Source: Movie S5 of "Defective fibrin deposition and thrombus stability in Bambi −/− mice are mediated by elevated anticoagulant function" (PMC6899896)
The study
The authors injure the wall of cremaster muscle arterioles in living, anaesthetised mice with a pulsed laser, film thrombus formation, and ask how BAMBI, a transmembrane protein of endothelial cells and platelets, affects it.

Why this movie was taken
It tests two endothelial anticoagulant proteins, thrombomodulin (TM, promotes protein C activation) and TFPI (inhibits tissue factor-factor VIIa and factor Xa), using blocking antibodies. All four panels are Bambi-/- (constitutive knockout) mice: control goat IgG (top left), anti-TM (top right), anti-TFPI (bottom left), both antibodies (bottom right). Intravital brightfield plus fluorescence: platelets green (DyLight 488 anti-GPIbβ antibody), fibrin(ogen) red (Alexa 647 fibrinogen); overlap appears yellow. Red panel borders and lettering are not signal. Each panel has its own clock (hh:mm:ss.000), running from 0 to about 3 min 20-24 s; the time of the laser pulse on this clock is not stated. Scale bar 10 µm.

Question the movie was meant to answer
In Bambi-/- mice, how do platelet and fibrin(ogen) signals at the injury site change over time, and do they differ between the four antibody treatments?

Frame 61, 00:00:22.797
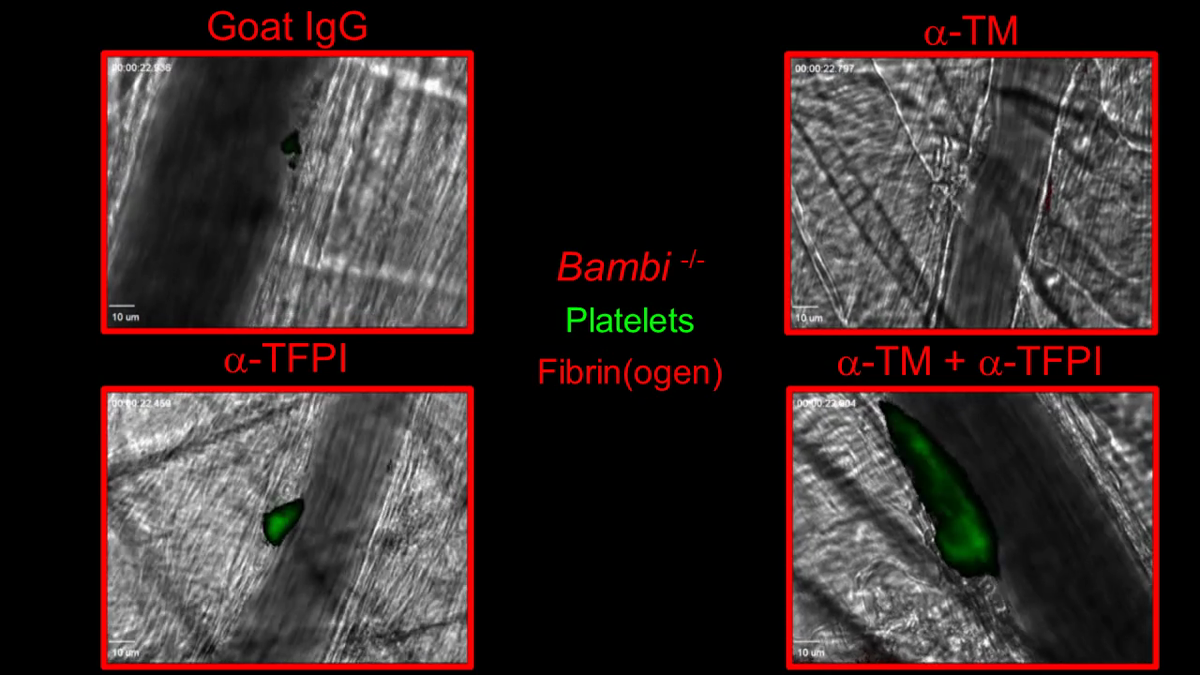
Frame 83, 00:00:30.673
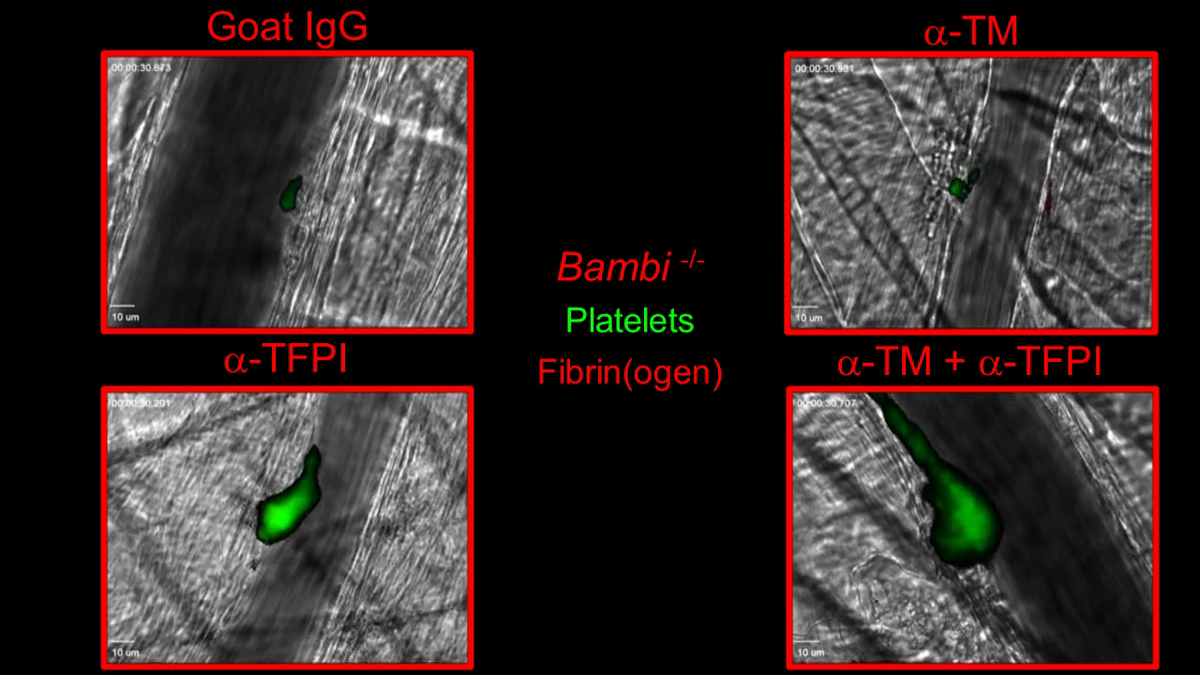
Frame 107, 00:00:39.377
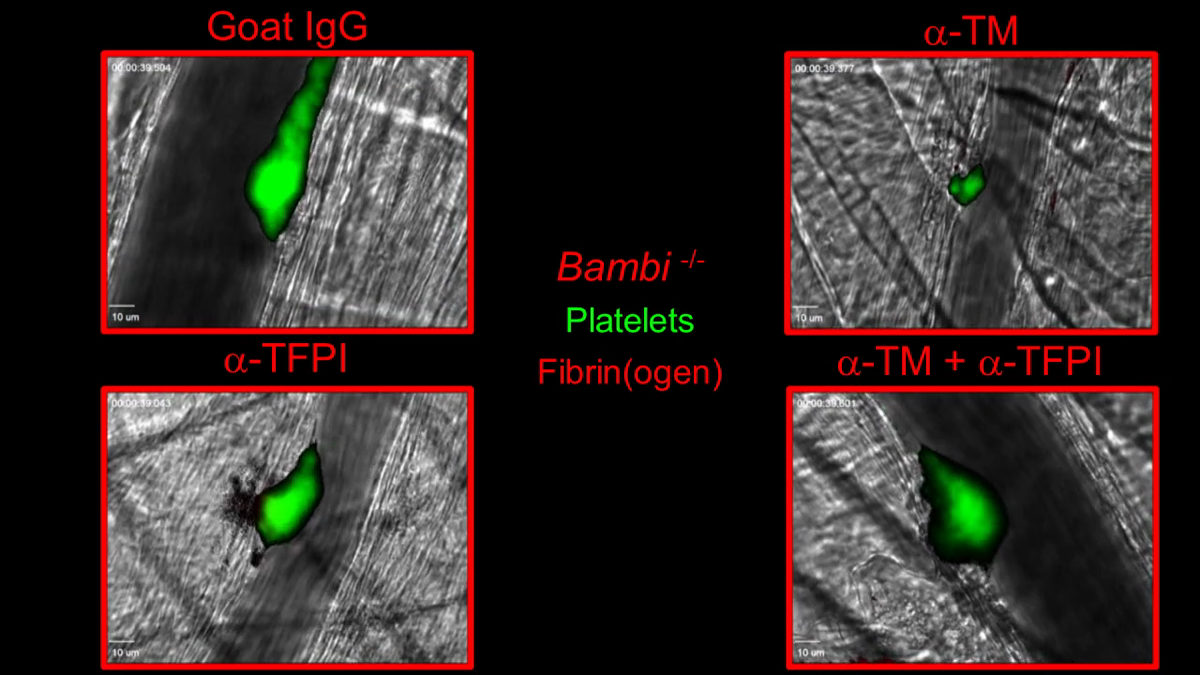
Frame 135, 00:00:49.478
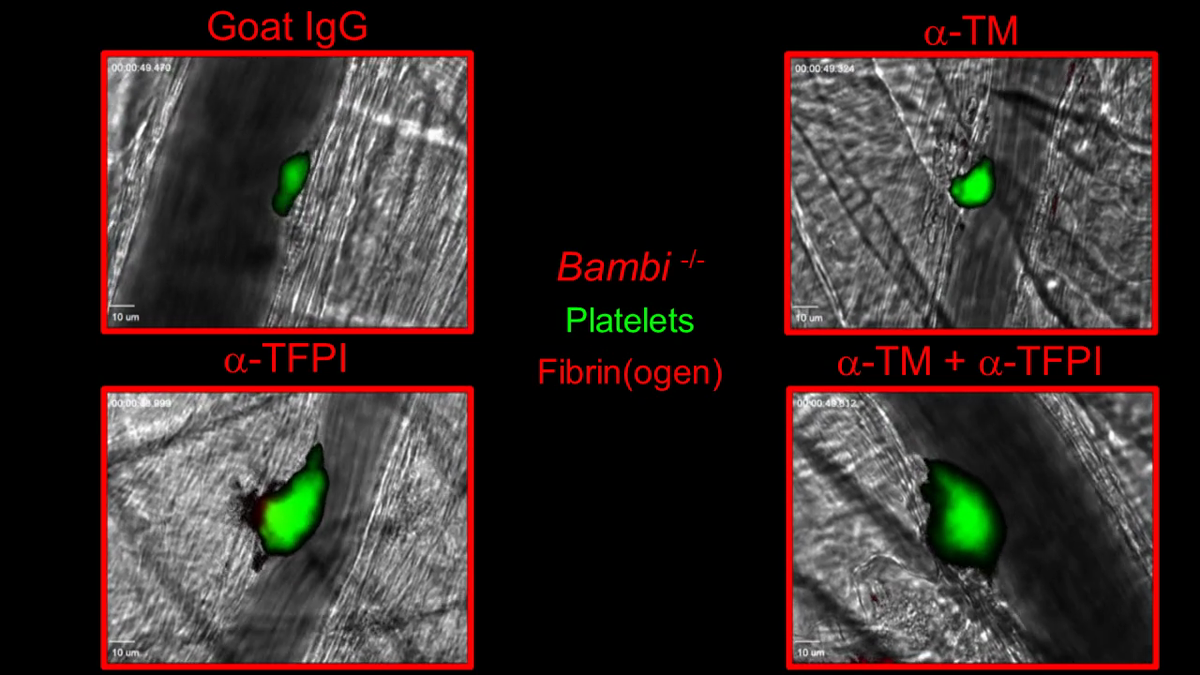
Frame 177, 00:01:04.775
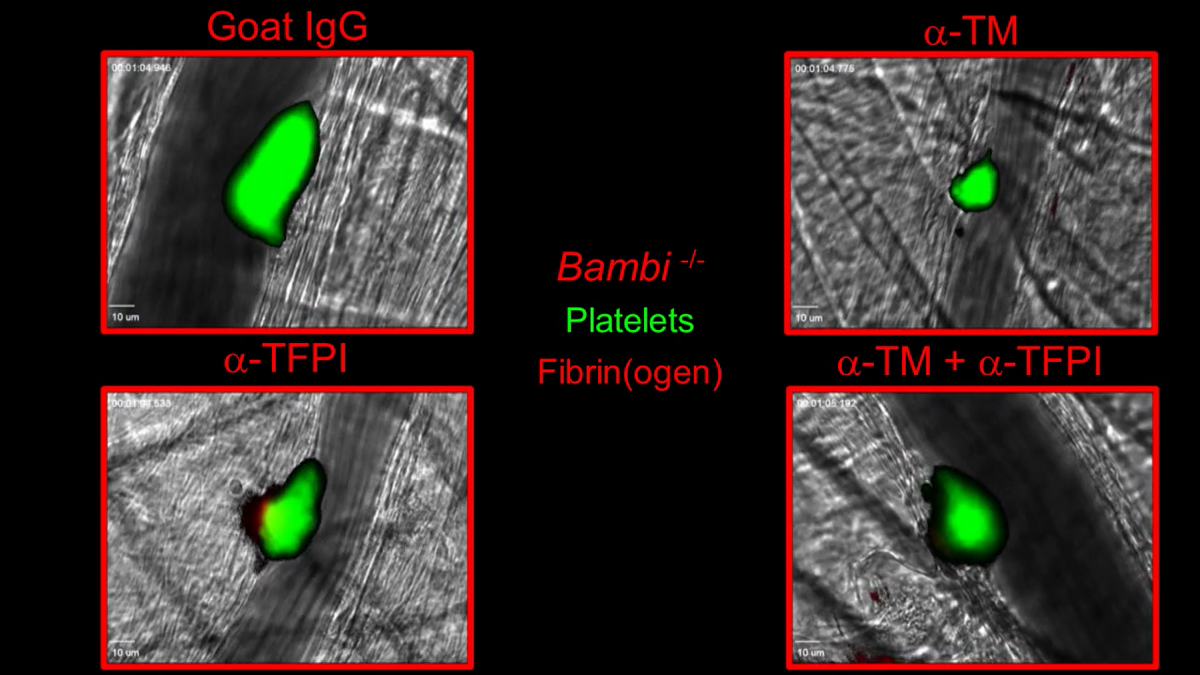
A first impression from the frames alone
One injury repeatedly builds and loses almost its whole platelet thrombus, like a relaxation oscillator. Seen: eight near-complete losses at about 28, 42, 75, 121, 145, 158, 175 and 197 s. Each leaves the wall without detectable platelets within about one capture, and each is followed by regrowth at the same place. Failure at the wall, with the body leaving in one piece, is unlike the gradual surface shedding expected when a firmly held core carries a loose shell. Inference: the wall stays reactive, platelet-platelet cohesion exceeds platelet-wall anchorage, and drag resets the system. Platelet area at any one time therefore understates total recruitment; cumulative embolised mass may be the better readout.

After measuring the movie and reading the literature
Whole clots repeatedly vanish and regrow
At one injured stretch of one Bambi-/- mouse arteriole, a platelet clot grew and then vanished from the display eight times in about three minutes, regrowing within seconds each time, an extreme example of the clot instability the source paper reports and counts.

Two things the first reader inferred cannot be tested here: that the bond fails at the wall itself, which needs unsaturated raw z-stacks, and that drag resets the system, which needs flow data.

What is seen holds. In the one control-IgG Bambi-/- vessel, 8 of 8 large losses remove at least 99.8% of the displayed platelet area within a single capture interval, and signal returns within seconds. The regrowth starts on the same stretch of wall, spread over about 42 px, rather than at one point. Sharpness at the eight loss captures is ordinary, though it dips near three of them, and in one of the eight the departing body is caught leaving the field. An imaging fault is therefore very unlikely.

The interpretation is partly supported. Embolisation without displayed fibrin and a still-reactive wall fit well. A bare wall is not shown: the overlay hides weak signal, unstained texture remains after some losses, and in a wild-type panel a nub survived a loss that my measure called complete. 'Relaxation oscillator' is too strong: break-off area and interval each vary 3.6-fold, so random detachment of a growing mass fits as well.

The pattern is neither universal nor exclusive. Three or more complete losses occur in only 2 of 14 other panels, hirudin-treated wild type (5 of 5 losses) and Tie2-Cre (3 of 4). Untreated knockout panels in S2 and S3 stay small after early losses, and complete losses occur once each in wild-type S3 and S6. The dual-antibody panel here has no large loss.

The source paper already reports this: emboli over 25% are counted, plotted with rescue by both antibodies, reproduced by hirudin and in Tie2-Cre, and thrombi are said to be probably reforming after embolisation. Eight losses against its mean of about 2.6 makes this vessel an extreme example. Detachment of entire thrombi, repeatedly, is also known in beta3-mutant mice, and periodic embolisation underlies the Folts model.

What is left is a hint. Among fibrin-labelled panels, losses with clear fibrin were complete in 0 of 6 and without it in 12 of 16, but 8 of the 12 are from this vessel, the vessel-level split is 0 of 5 against 3 of 5, and the cut was chosen afterwards. Rescoring the raw recordings for the fraction left behind against local fibrin would test it. Cumulative loss as a readout is sensible: the eight peaks sum to 4.5 times the largest.

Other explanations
1. Failure just above a thin residual platelet layer: about 45%. For: display floor, wall texture after losses, nub in S6 WT, fast regrowth. Against: nothing above the floor for 1-4 captures in the IgG panel. Untested: raw or z data.
2. Threshold-driven relaxation oscillator: about 15%. For: sawtooth, 8 of 8. Against: CV of peaks 0.45 and of intervals 0.49. Larger peaks after longer growth (Spearman 0.80, p=0.017) is expected under random failure too.
3. Focus change, drift or dropped fluorescence: under 3%. For: sharpness dips to 0.17-0.23 near three losses. Against: 0.26-0.32 at all eight loss captures, gradual regrowth from small spots, body leaving in frame 331.
4. Repeated laser pulses: under 10%. Methods describe one injury of 5-15 pulses; pulse times are not marked, so not excluded by measurement.

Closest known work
Nearest: PMC6899896 (opened; source), same mice, emboli counted, reforming stated. Left over: single-vessel timing and the complete/partial split.
PMC5576334 (opened): beta3 DiYF mice, carotid; parts of or entire thrombi detach, about 7 large ones per mouse in 10 min, and repeated detachment after platelet transfer. Differs in vessel, injury and cause (platelet integrin).
PMC3096575 (opened): Folts model in dog coronary; platelet thrombi periodically form and embolise. Differs in a stenosed large artery, read by flow.
Other hits seen as abstracts only. A fibrinogen-deficient mouse arteriole study recalled from memory was not found, so not tested.

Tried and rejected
Focus loss and drift at losses: rejected. Regular period or fixed break-off size: rejected. Knockout-specific complete loss: rejected, also in WT S3 and S6. Falling regrowth rate (p=0.07): inconclusive. Scale-bar calibration failed, areas are in pixels. Not run: lower green threshold at the wall after losses, and any test on raw data.

